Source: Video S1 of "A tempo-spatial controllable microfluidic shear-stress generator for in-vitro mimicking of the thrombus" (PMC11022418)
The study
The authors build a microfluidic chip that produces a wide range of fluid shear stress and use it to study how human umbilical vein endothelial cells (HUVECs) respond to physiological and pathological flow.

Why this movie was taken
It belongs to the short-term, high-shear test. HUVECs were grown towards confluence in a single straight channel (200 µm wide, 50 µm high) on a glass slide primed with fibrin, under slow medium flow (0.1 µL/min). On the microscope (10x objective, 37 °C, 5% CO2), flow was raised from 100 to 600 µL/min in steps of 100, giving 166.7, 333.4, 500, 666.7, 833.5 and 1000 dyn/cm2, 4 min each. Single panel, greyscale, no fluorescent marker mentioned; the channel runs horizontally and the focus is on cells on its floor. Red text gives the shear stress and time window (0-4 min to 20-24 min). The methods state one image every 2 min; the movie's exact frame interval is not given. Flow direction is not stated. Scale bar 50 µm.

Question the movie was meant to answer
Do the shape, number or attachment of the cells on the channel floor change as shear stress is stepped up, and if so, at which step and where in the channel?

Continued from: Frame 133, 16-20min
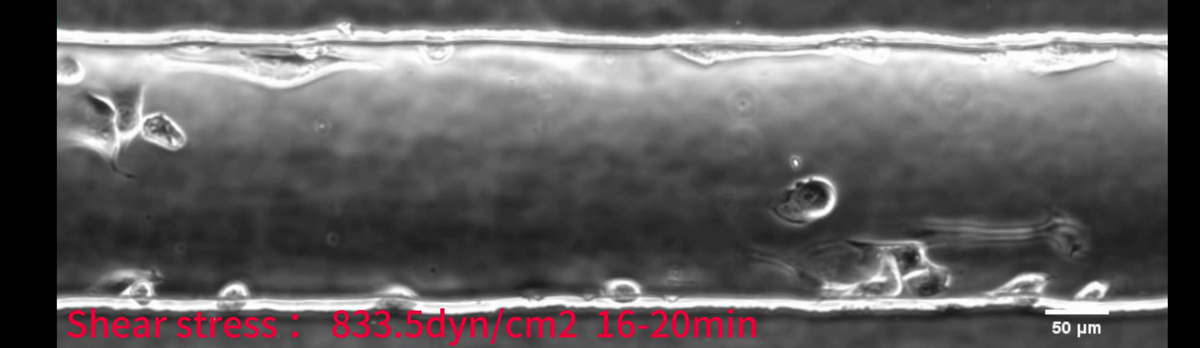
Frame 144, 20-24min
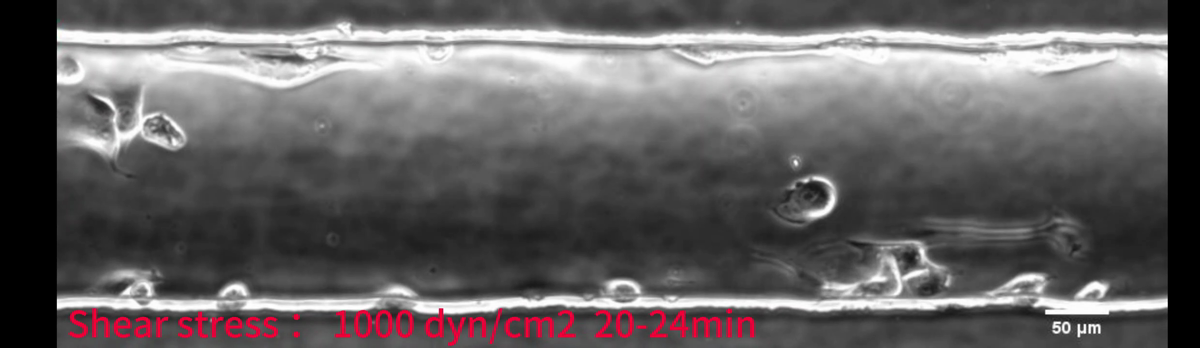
The surviving endothelial cells show no visible change as the label moves to 1000 dyn/cm2. The compact cell alone in mid-channel keeps its bright margin and probable nucleus, the small clusters keep their shapes, and no cell detaches or rounds further. As at earlier steps, this is probably the last exposure from 833.5 dyn/cm2 under a new label, so it is not evidence that adhesions withstand the final load.

As a baseline, most remaining cells lie along the side walls, some as thin, stretched bodies and others as low domes like the one in the close-up. In a channel this shape, flow slows toward the corners, so these cells probably feel well below the nominal stress, and their survival need not mean stronger integrin adhesion. The lone mid-channel cell lacks that shelter and visible neighbours, so it is the clearest test of adhesion strength in the next distinct exposure.

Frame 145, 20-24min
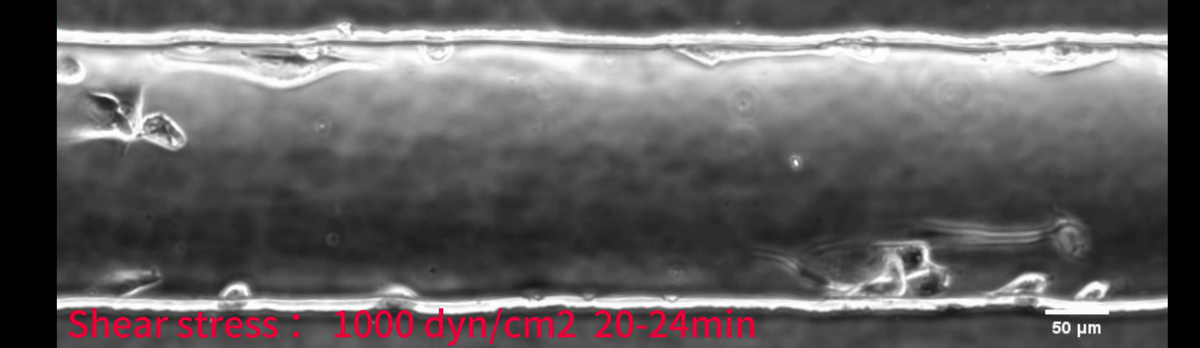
Endothelial cells are still failing at 1000 dyn/cm2, in what looks like the first distinct exposure at this step. The lone mid-channel cell is gone, so its few adhesions could not hold without shelter or neighbours. A low dome against the side wall has also detached, and another wall cell is reduced to a slender oblique body, so slower flow near the wall lowers the risk without removing it.

Among the attached survivors, one cell in the small cluster away from the wall loses its trailing process and becomes compact and spiky, probably held at a few anchor points. In the close-up, the wall cluster stays, but its upper cell draws in one pointed edge by roughly 20 µm.

The fan-shaped end of the axial strands rounds up into a blurred body. It lies off the plane of the floor cells, so it may be a cell or fragment lifted off and held by membrane tethers, or a cell on the channel roof drawn out by flow; these frames cannot decide. Either way, the strands' trailing to one side hints that flow runs toward that body. Most other wall cells hold.

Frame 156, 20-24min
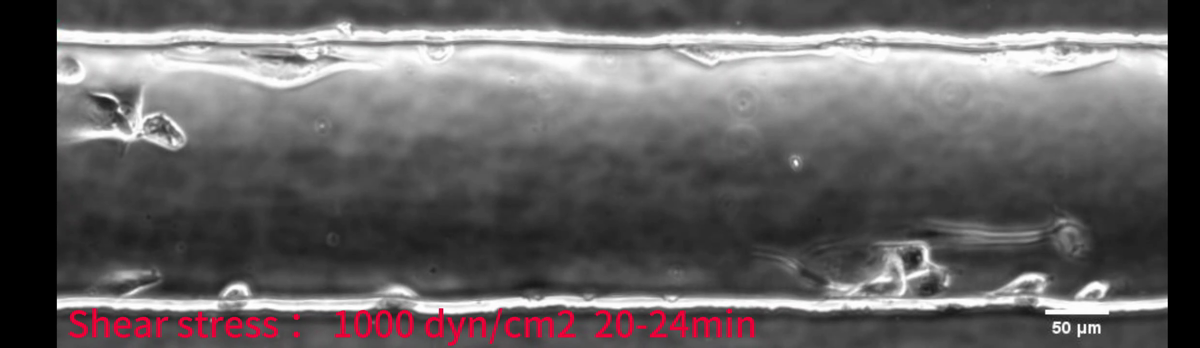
The endothelial cells that remain at 1000 dyn/cm2 show no visible change: the compact, spiky cell keeps its anchor points, the wall cells keep their outlines, and no cell detaches or spreads. Even fine detail matches, so this is probably one exposure held on screen. It cannot show whether the last adhesions have steadied. For the same reason, the stillness of the blurred body at the end of the axial fibres does not tell us whether it is firmly tethered or swaying in the flow.

In the close-up, mid-channel floor holds no spread cell, only a small bright particle, perhaps debris. Beside it, the wall cluster trails thin, blurred strands along the channel, away from the side where the tethered body lies. If these are retraction fibres still gripping the fibrin-primed floor behind cells pushed along it, they fit my guess that flow runs toward that body, though ordinary cell processes could look the same.

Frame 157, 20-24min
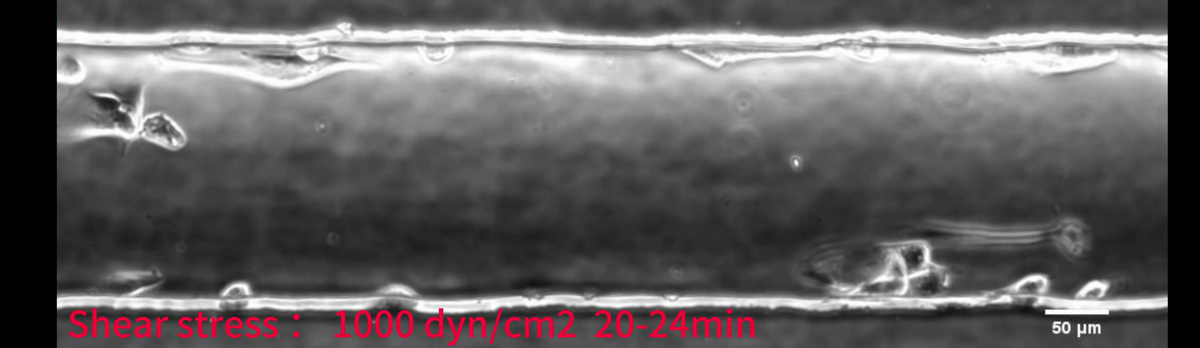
The endothelial cells in the wall cluster lose their long trailing strands at 1000 dyn/cm2, while their bodies hold. The strands' far end draws in by roughly 40 µm, and a blurred, looped outline now curves back beside the cluster. The far attachment has probably failed, letting the strands recoil or be swept back over the cells. The latter would fit flow running toward the tethered body, but elastic recoil or actomyosin retraction could look similar. The blur suggests that the loop is lifted above the floor.

Near the same wall, the slender oblique cell keeps its main outline and loses at most a little of its faint trailing edge, so its remaining grip still holds. The other wall cells and the spiky cell barely change. This is a new exposure, so the nearly unchanged position of the blurred body now gives real, though brief, evidence that whatever attaches it is holding. Adhesion is therefore still failing locally, even though I see no whole cell clearly detach.

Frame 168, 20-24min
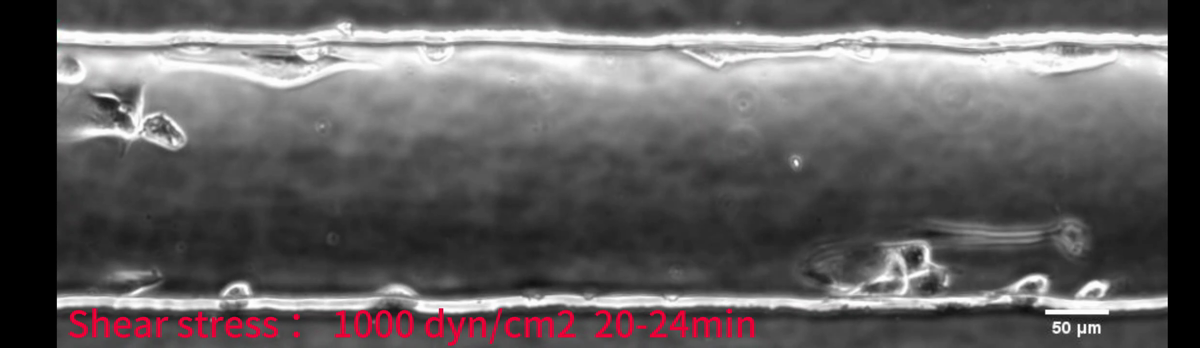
The endothelial cells still attached at 1000 dyn/cm2 show no visible change: the wall cells, the looped strands and the tethered body all keep their outlines, and no cell detaches. Fine detail matches too, so this is probably one exposure held on screen and cannot show that adhesion has steadied.

The close-up does suggest how the small cluster away from the wall is holding on. A spiky cell with concave edges sends thin processes across the channel, probably to its last integrin anchor points on the fibrin-primed floor. An oval cell meets it only at a narrow neck, on the side toward the tethered body. If flow runs that way, as I have guessed, the oval cell may be hanging downstream from its neighbour, partly through a remaining cell-cell contact, although adhesions under its own body could also hold it. Its survival therefore need not reflect strong grip of its own.

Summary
Endothelial cells hold this floor through adhesions, probably integrins gripping the fibrin-primed glass and linked to actin, with support from neighbours. Detachment follows when drag, perhaps helped by actomyosin contraction, exceeds that grip. At 0-4 min (166.7 dyn/cm2) most cells held, but some drew in their edges and a few apparently detached. At 4-8 min (333.4) individual haloed cells left, others rounded and one slid. At 8-12 min (500) losses occurred in several places, followed under the same label by a large wave; a smaller one coincided with the switch to 666.7. At 12-16 min (666.7) two further waves cleared much of mid-channel. At 16-20 min (833.5) the floor became almost bare. At 20-24 min (1000) the lone mid-channel cell left, while wall cells and small clusters mostly persisted. Cells often retracted before leaving, and none clearly spread again or aligned actively. The movie holds only 14 distinct exposures, so stillness between waves does not show that adhesion had steadied.

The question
Yes: shape, number and attachment all change. Rounding and slight loss begin at 166.7 dyn/cm2 (0-4 min), and clear single-cell loss at 333.4 (4-8 min), yet the share of mid-channel floor showing cell texture stays near 59%. It falls to about 44% during 500, 22% during 666.7, 9% during 833.5 and 5% at 1000, so major loss begins at 500. Mid-channel empties first; side-wall cells last longest, still present at 20-24 min.

The movie answers clearly that and where cells are lost, but only partly at which step. Fourteen exposures at 2-min spacing would span 26 min, not 24, so a label can be off by about one exposure. Rising shear is also confounded with accumulated time because no constant-shear control is shown. Calculated floor shear in this channel is only about half the central value 10 µm from a side wall, so wall survival need not mean stronger adhesion.

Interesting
1. Retraction often precedes loss: a smooth oval cell became a dome and shifted roughly 15 µm along the channel at 333.4 dyn/cm2, then left at 500. Edge adhesions may fail first, raising drag on the remainder. The sequence is fairly certain, the cause is not. Image paxillin and actin at seconds resolution, with and without a ROCK inhibitor.

2. Some haloed bodies vanished and left flatter cells beneath or beside them, notably a nucleated cell at 500. Cells may have rested on others through weak contacts, so early loss may partly measure cell-cell adhesion. Moderately sure; a collapsed bulge is possible. Confocal imaging with membrane and nuclear labels before flow would test this.

3. Blurred axial strands ran past cells that were still attached at 666.7, outlasted them, and ended in a blurred body that stayed at 1000. They may be membrane tethers, a lifted fibrin strand, or a cell on the channel roof, so they do not yet show that cells tear away from their anchors. Low confidence in identity. Record flow direction, focus through the channel depth, and label membrane, actin, integrin and fibrin.

